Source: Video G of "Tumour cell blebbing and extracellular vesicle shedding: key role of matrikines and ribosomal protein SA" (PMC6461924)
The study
The authors treat cultured human tumour cells with elastin degradation products (EDPs, soluble fragments of the matrix protein elastin) and examine cell shape, the cell surface, released material and the receptor and signals that may be involved.

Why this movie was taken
It belongs to a set of four (E to H) comparing cells with and without EDPs and with and without EGCG, a green tea polyphenol used as a pharmacological tool directed at RPSA, a candidate elastin receptor. According to the caption, this is the EGCG without EDPs condition. The cells are HT-1080 human fibrosarcoma cells expressing GFP-Hsp90 (green, shows where the tagged chaperone Hsp90 is). Single panel, live imaging described as spinning disk microscopy. The general methods give 10 µM EGCG for the counting assay, and z-stacks about every 22 s for 20 min for live imaging; whether these apply to this file is not stated. No clock or scale bar is visible.

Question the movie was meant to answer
How do cell shape, the cell surface and GFP-Hsp90 distribution behave over time with EGCG and no added EDPs?

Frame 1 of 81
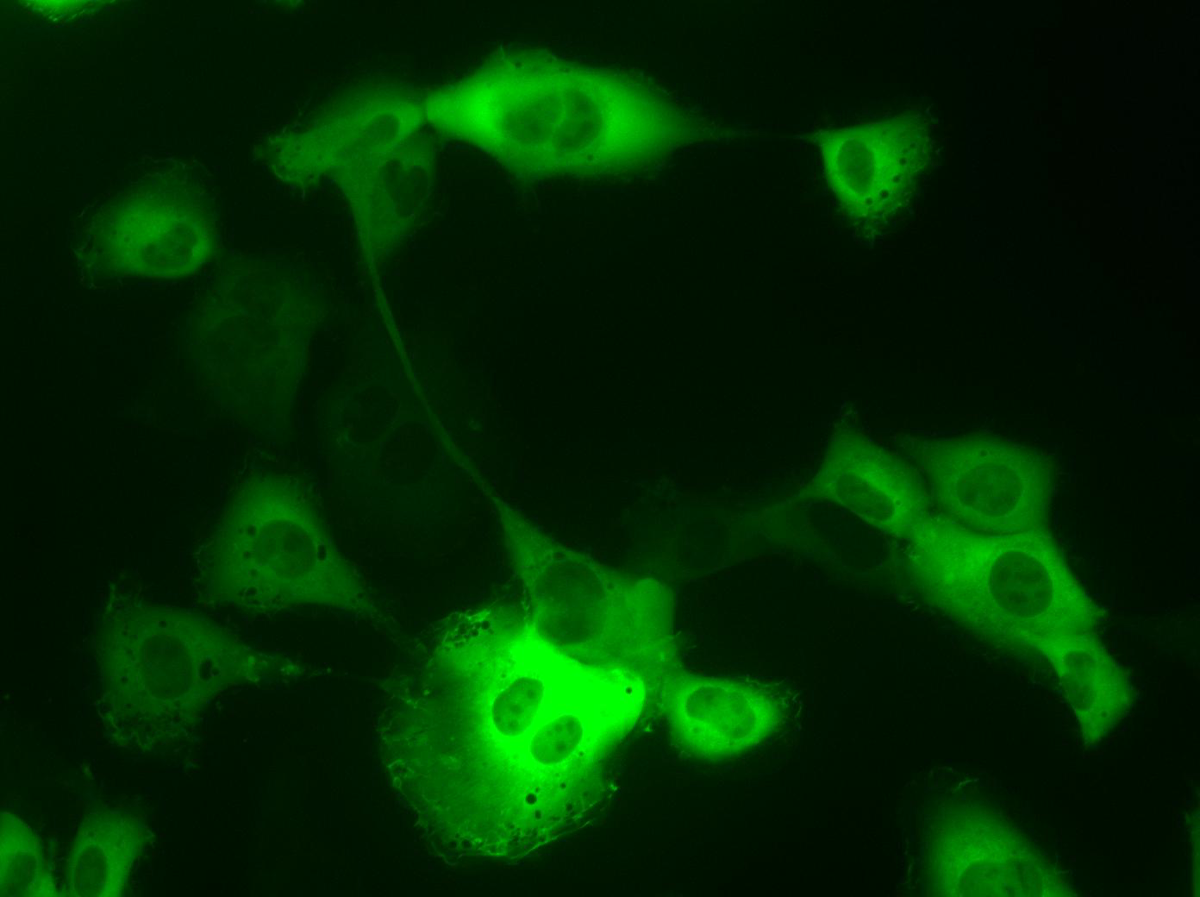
These HT-1080 fibrosarcoma cells are attached and spread, and they crawl by pushing out actin-driven ruffles and fine protrusions while their rears retract. Hsp90 is an abundant, mostly cytosolic chaperone that helps client proteins, including many signalling kinases, stay folded; in other tumour work some of it also reaches the cell surface or is released. The study asks whether elastin fragments change cell shape and shedding through a receptor such as RPSA. Here the cells have EGCG but no fragments, so the movie tests what the drug does on its own; EGCG has other targets, reportedly including Hsp90 itself.

At the start, GFP-Hsp90 fills the cytoplasm and is weaker in the nuclei, where nucleoli stand out as darker spots. It is excluded from round vesicles, probably vacuoles or lipid droplets. Brightness differs widely between cells, most simply from unequal expression and cell thickness. Many cells are polarised, with fringed, ruffled margins, and long thin processes stretch between some neighbours; these could be trailing tails or remnants of division. The brightest cell appears binucleate, with a broad ruffled edge. Smooth bulges beside it could be blebs or thick cell edges, but widespread blebbing is not evident. One frame cannot show whether the margins are active.

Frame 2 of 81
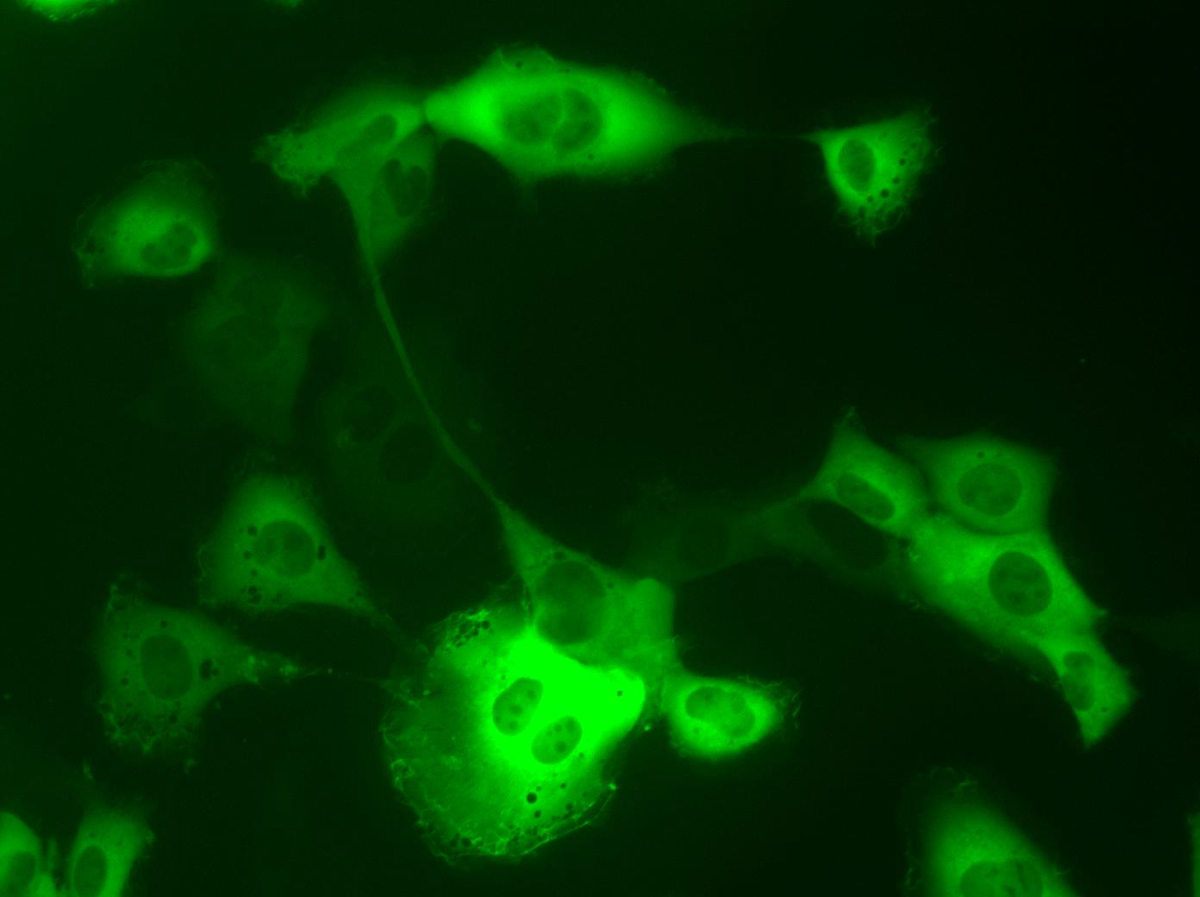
The cells are remodelling their edges while their bodies stay in place, so the margins are already active in EGCG without elastin fragments. The fine fringes of the brightest, binucleate cell and of the vacuolated cell on its left are redrawn between the two frames: small folds and spikes shift or change shape, yet neither outline clearly advances or withdraws. Actin polymerisation and membrane folding probably drive this. GFP-Hsp90 would reveal the folds simply because they contain cytoplasm, so their brightness need not mean that the chaperone is recruited there.

Nuclei, the larger vesicles and the long processes between cells hold their positions, as expected if whole-cell crawling is much slower than ruffling. Hsp90 remains cytoplasmic, with no new blebs and no clear release. The faint brightening of the whole field, including cell-free areas, is more likely an exposure or display change than Hsp90 leaving cells.

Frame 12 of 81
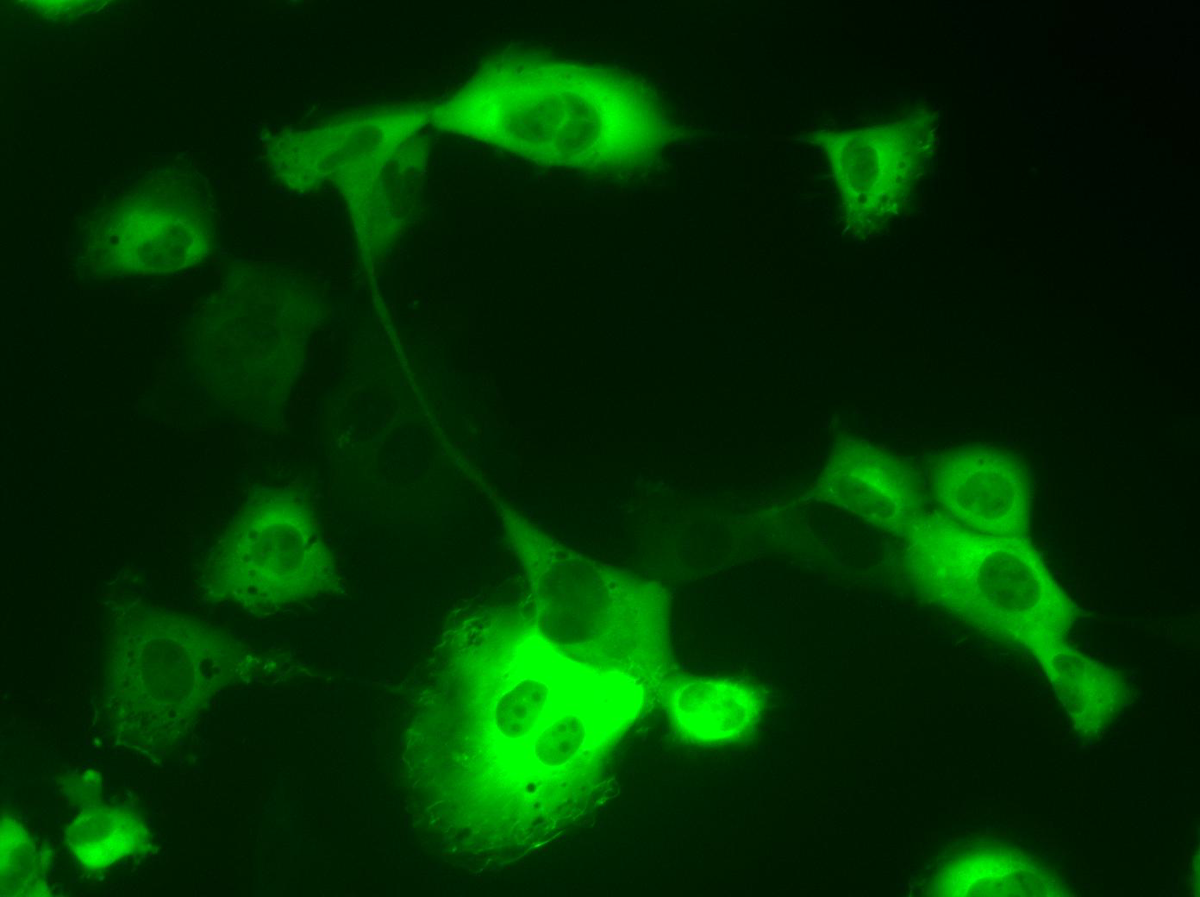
Several cells have switched from ruffling in place to contracting, so EGCG without elastin fragments does not keep cell shape stable here. A cell near the lower left collapses abruptly, mostly between frames 5 and 6, and a thin extension on its far side fills into rounded lobes by frames 8 to 9, probably blebs, where cortical contraction pushes cytoplasm against weakly anchored membrane. A small round bud then stands on one lobe at frame 10 and lies clear of it at frame 11. By frame 12 it is a free GFP-Hsp90-positive particle, so this cell has probably shed a fragment or vesicle carrying the chaperone. A floating particle that happened to pass over the lobe is the main alternative.

The triangular left-hand cell pulls in its long tail, the small neighbour of the brightest cell compacts, the upper right cell of the cluster loses its pointed corners, and the brightest cell's outer margin draws inward. Actomyosin tension outpacing adhesion would explain this. GFP-Hsp90 brightens in the compacting cells most simply because they thicken, though focus also shifts. The response is uneven: the vacuolated cell stays spread and the long tether persists. EGCG, light damage or ordinary rear retraction could each contribute, and this movie alone cannot separate them.

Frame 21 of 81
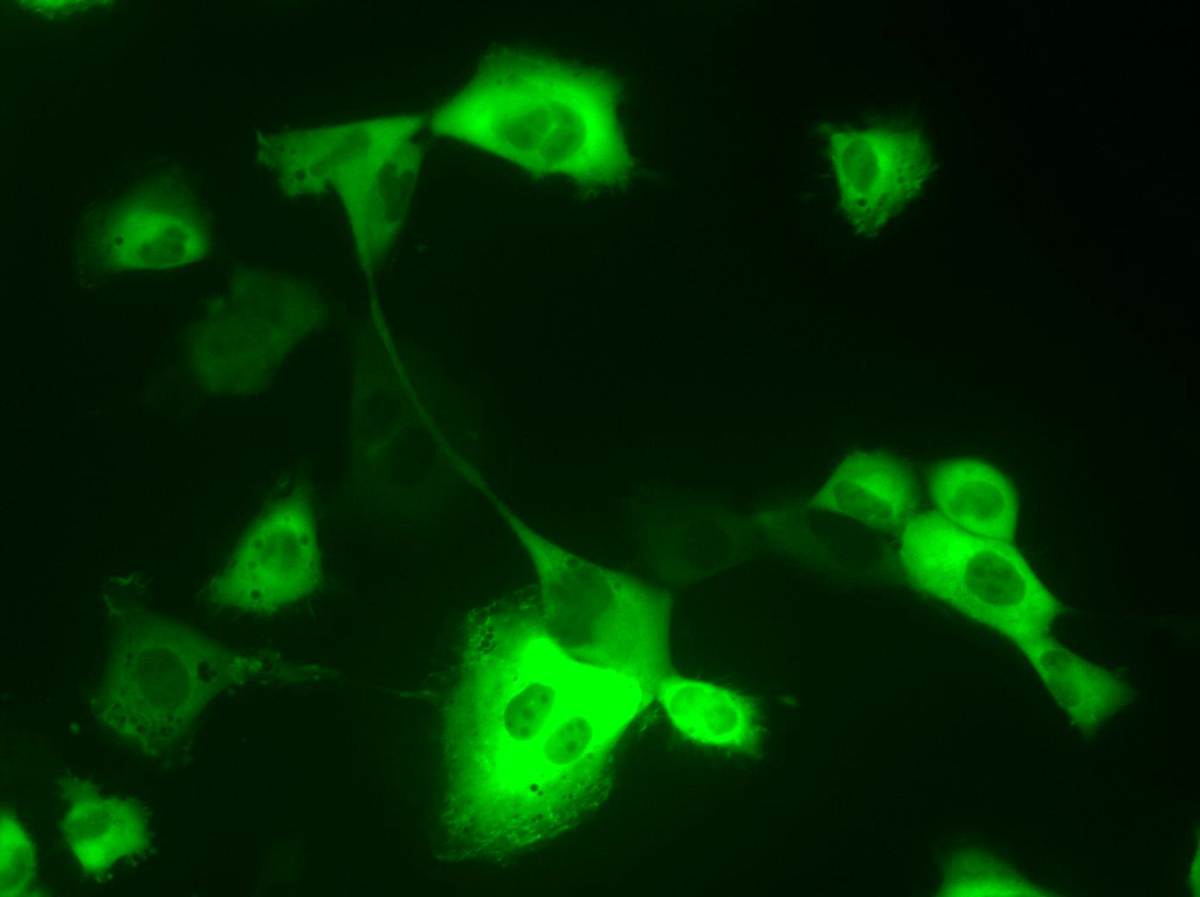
Contraction continues, and it has now cost two cells the link between them. The faint tether joining the upper binucleate cell to the isolated cell on its right is lost between frames 13 and 15. Both cells then lose the corners that pointed along it, and the binucleate cell recoils into a blunt, fringed edge. Loss this fast suggests that a strand under tension broke or let go, though which end failed cannot be seen.

Elsewhere, the upper left cell of the right-hand cluster exchanges its spike for a smooth dome, and the brightest cell's outer margin withdraws further. Two dim, touching cells on the left compact slowly, then lose a pointed corner abruptly between frames 20 and 21. The small neighbour of the brightest cell leaves a trace of its former reach: at frames 17 to 18 a thin strand with a swollen tip projects from its edge, and by frame 20 only the tip is visible, fixed in place. It is probably cytoplasm on a retraction fibre still stuck to the substrate.

The collapsed cell's lobes have mostly given way to a ragged edge, which fits reversible blebbing better than progressive death, and the particle that probably came from it wanders nearby. The long tether still holds. GFP-Hsp90 in the cells remains cytoplasmic.

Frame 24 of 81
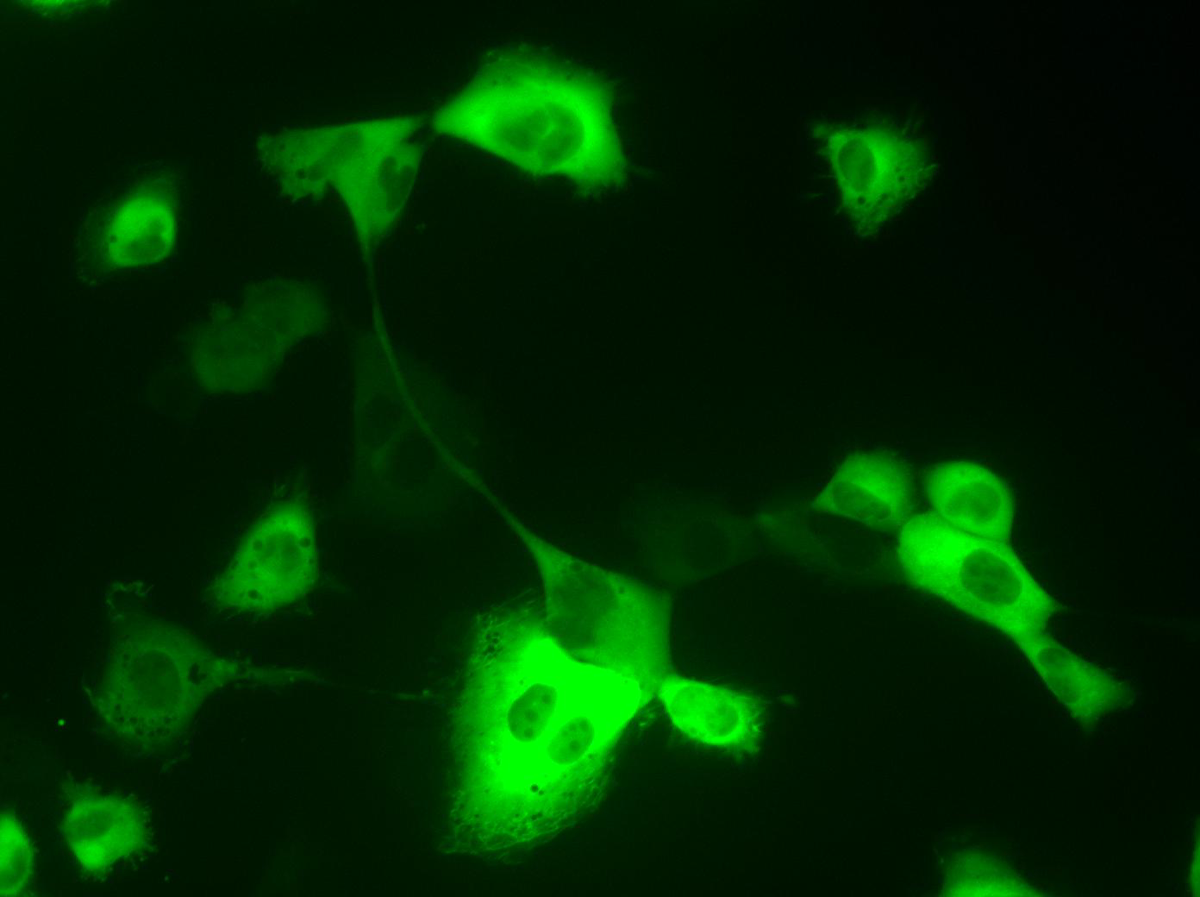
The cell at the far upper left is pulling in one side, another case of contraction overcoming adhesion, but with a clear direction this time. Its right-hand edge, nearest the paired cells, withdraws in two quick steps, at frames 23 and 24, and the nucleus shifts with it toward the dim, thin lamella on the opposite side. That lamella stays spread and does not clearly advance. This resembles rear retraction in a polarised cell, probably driven by myosin pulling on weakening adhesions, more than collapse from all sides. GFP-Hsp90 brightens and the nucleus becomes less distinct as the body compacts, as expected if cytoplasm piles up over it.

The two dim, touching cells below round up separately, so the line between them becomes a notch. The very dim cell with two nuclei beneath the long tether also narrows, so weak expression does not spare a cell. The brightest cell's outer margin withdraws a little more. The long tether still holds, so tension has not broken every link. The small bright particle near the vacuolated cell is the one that separated from the collapsed cell's lobe; it keeps shifting position in no steady direction, as a free particle in the medium would.

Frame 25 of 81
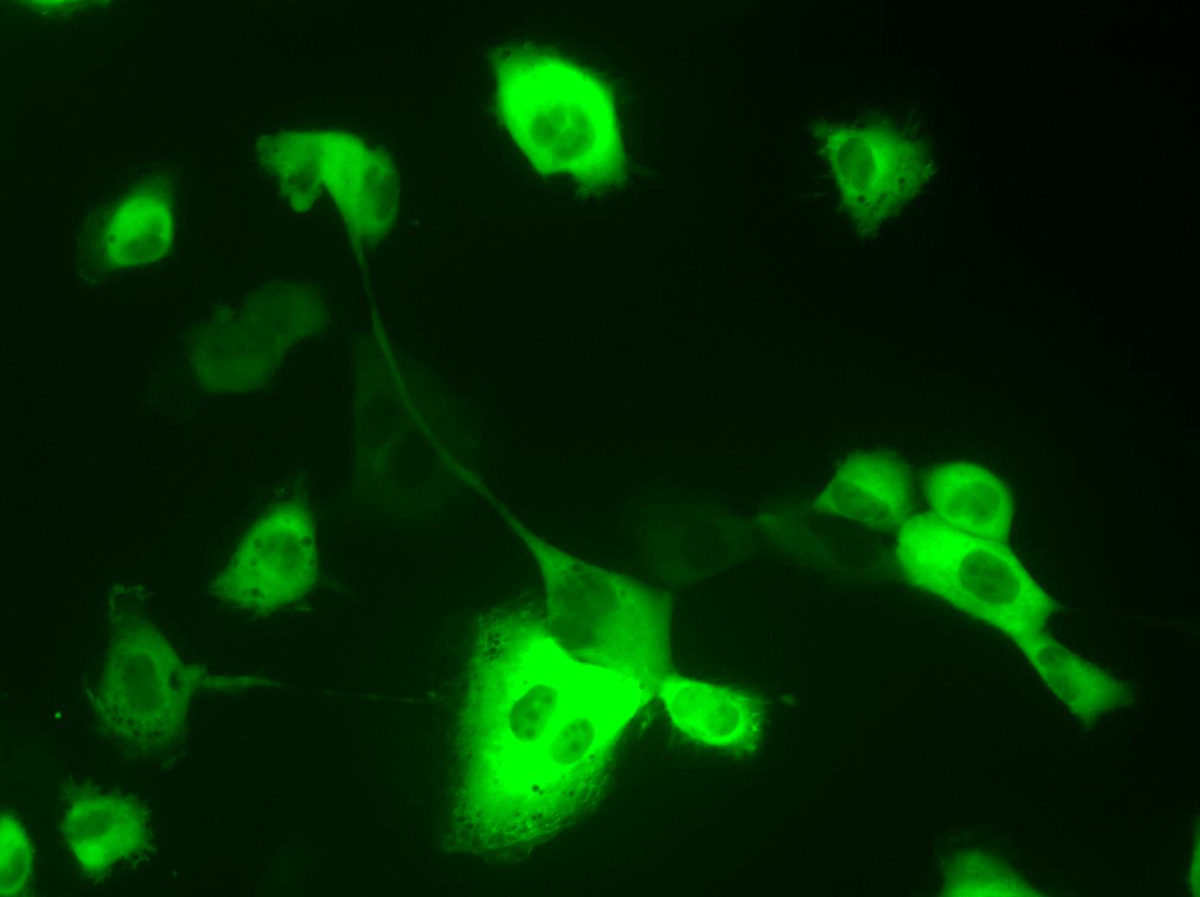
The upper paired cells and the upper binucleate cell have snapped apart. The narrow contact joining them at frame 24 is gone one frame later, and both sides have recoiled: the binucleate cell has lost its long pointed corner for a blunt edge, and the paired cells have rounded off, carrying the right-hand nucleus away from the break. Recoil on both sides means the contact was under tension, probably from actomyosin pulling against cell-cell adhesion. Whether adhesion or a membrane strand failed is not visible.

On the far side of the paired cells, a smooth lobe now bulges from a formerly ragged edge, perhaps a bleb as released tension redistributes cytoplasm, or a fold. GFP-Hsp90 brightens in both recoiled bodies, as expected from thickening. The long tether survives, its upper end shifting with the recoil.

The vacuolated cell, spread until now, also narrows on its tail side, leaving a thinner, shorter-looking tail. Contraction is therefore reaching cells that had resisted it. No particle is seen leaving either side of the break.

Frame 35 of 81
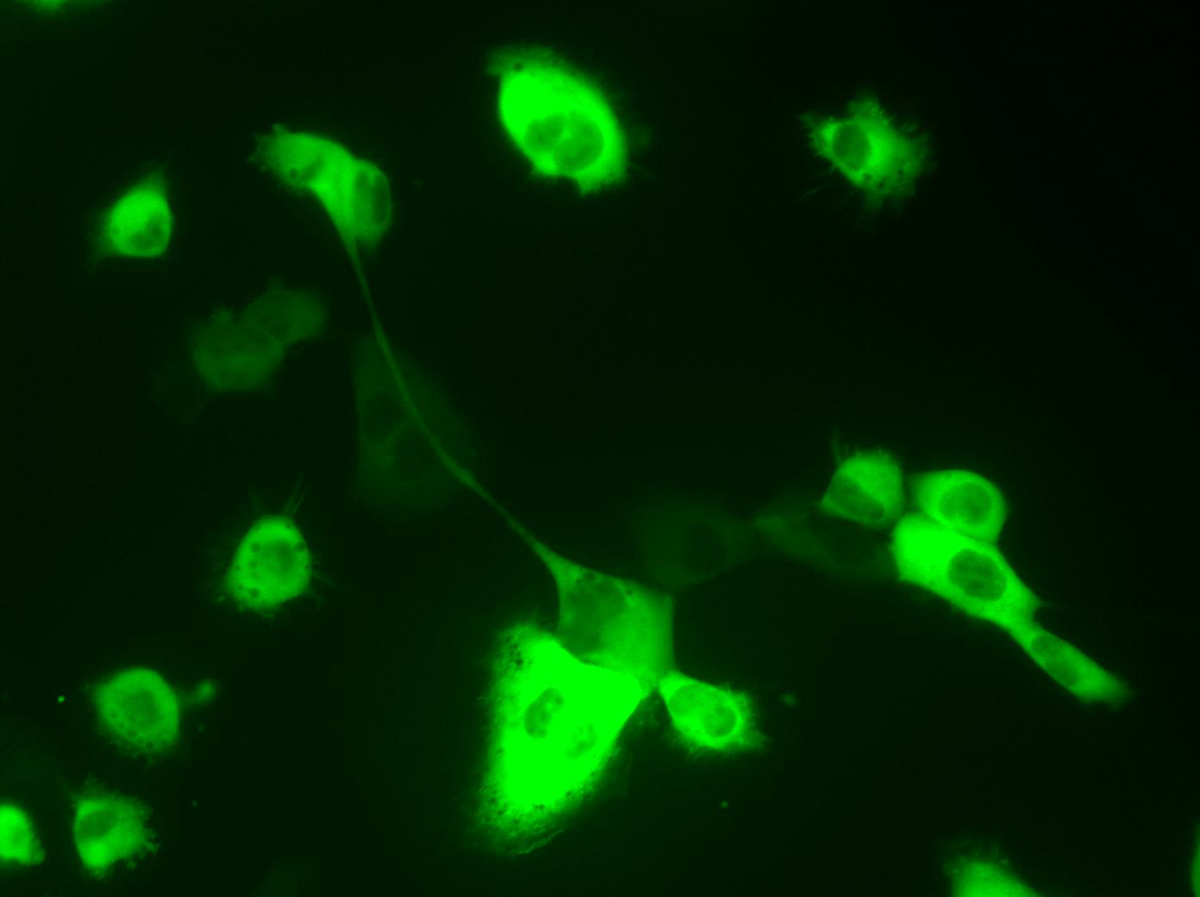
The vacuolated cell has now lost its hold, moving from narrowing to nearly complete rounding. The faint thread running from its tail toward the brightest cell gives way at about frame 26, leaving a short remnant at the brightest cell's margin. The tail then shortens, and by frames 32 to 33 the body has pulled in its fringed upper corner and become round, with a knob-tipped stub where cytoplasm has probably pooled. A tense strand giving way, followed by cortical contraction as adhesions release, would explain this order. A neighbour at the left edge of the field rounds up in a single step between frames 28 and 29.

The triangular cell rounds more slowly, leaving straight, fine fibres that are probably still anchored. The very dim cell beneath the long tether keeps narrowing, and the brightest cell's margin retreats as its nuclei become harder to see, consistent with thickening. Cells at both ends of the expression range are therefore contracting.

The far upper left cell also loses most of its thin lamella, which weakens my earlier rear-retraction reading and favours general contraction. The paired cells' bulge has merged into a smoother outline, so it was transient. The long tether persists. Small positive particles also drift into open areas without a visible source, so a loose particle need not come from the nearest cell.

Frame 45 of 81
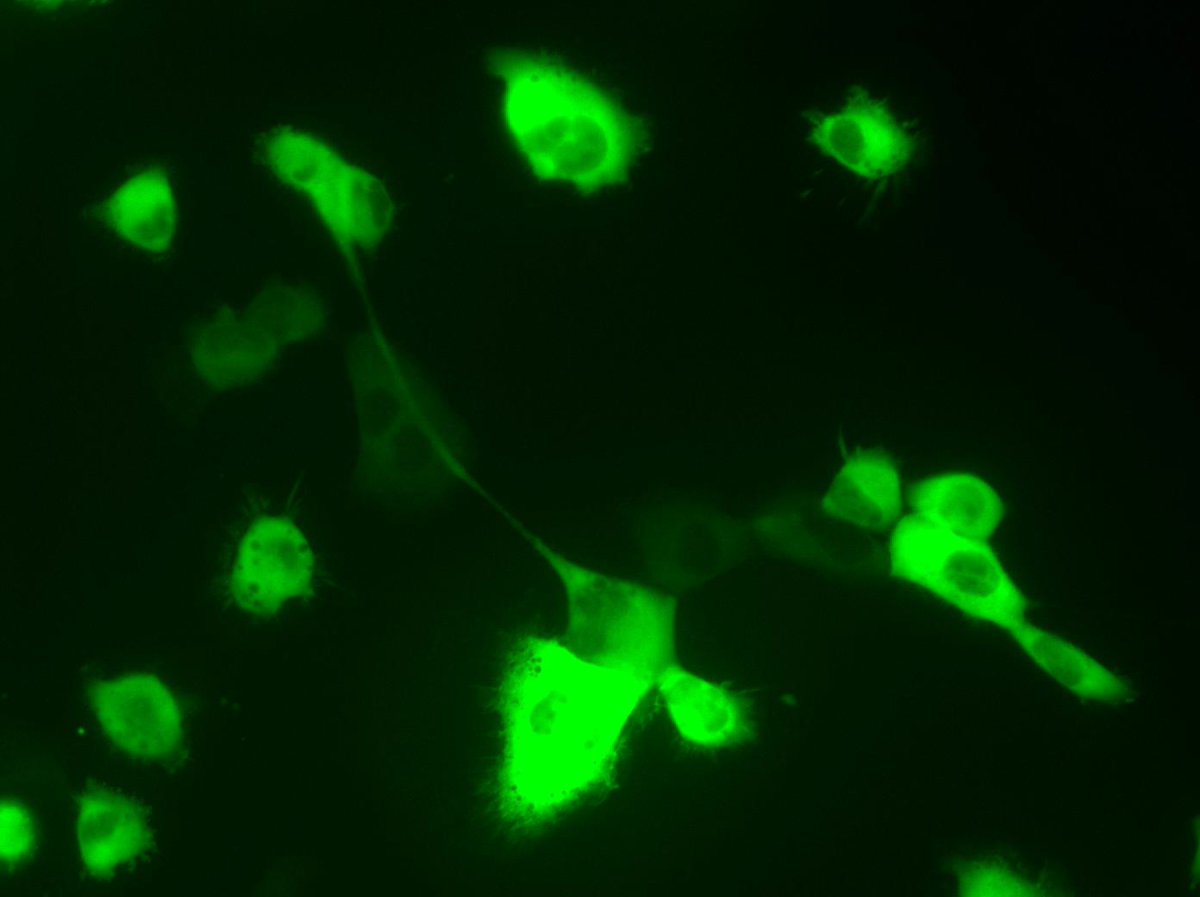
Contraction is now slower and steadier, with cells tightening around their remaining anchors and no link visibly breaking. The vacuolated cell keeps its knob-tipped stub until about frame 40, then the stub blurs, dims and is nearly gone by frame 45. Reabsorption into the rounded body is likely, but lifting out of focus could look the same.

The isolated upper right cell compacts and leaves thin straight strands, probably retraction fibres. The brightest cell's free margin withdraws into a denser fringe, and its second nucleus is almost hidden as bright cytoplasm thickens over it. Its other flank grows small folds, as expected if a shrinking cell gathers surplus membrane into folds.

The upper binucleate cell differs: its right edge becomes broader and more fringed, perhaps a local ruffle, so actin-driven protrusion has probably not stopped. The long tether survives and its anchoring cell stays spread with concave, taut edges, so adhesion persists there. A tiny positive particle drifts across open space toward the small neighbour of the brightest cell and fades at its margin by about frame 43; it arrives from elsewhere and is not seen to leave that cell. Hsp90 inside the cells remains cytoplasmic, with no widespread blebbing.

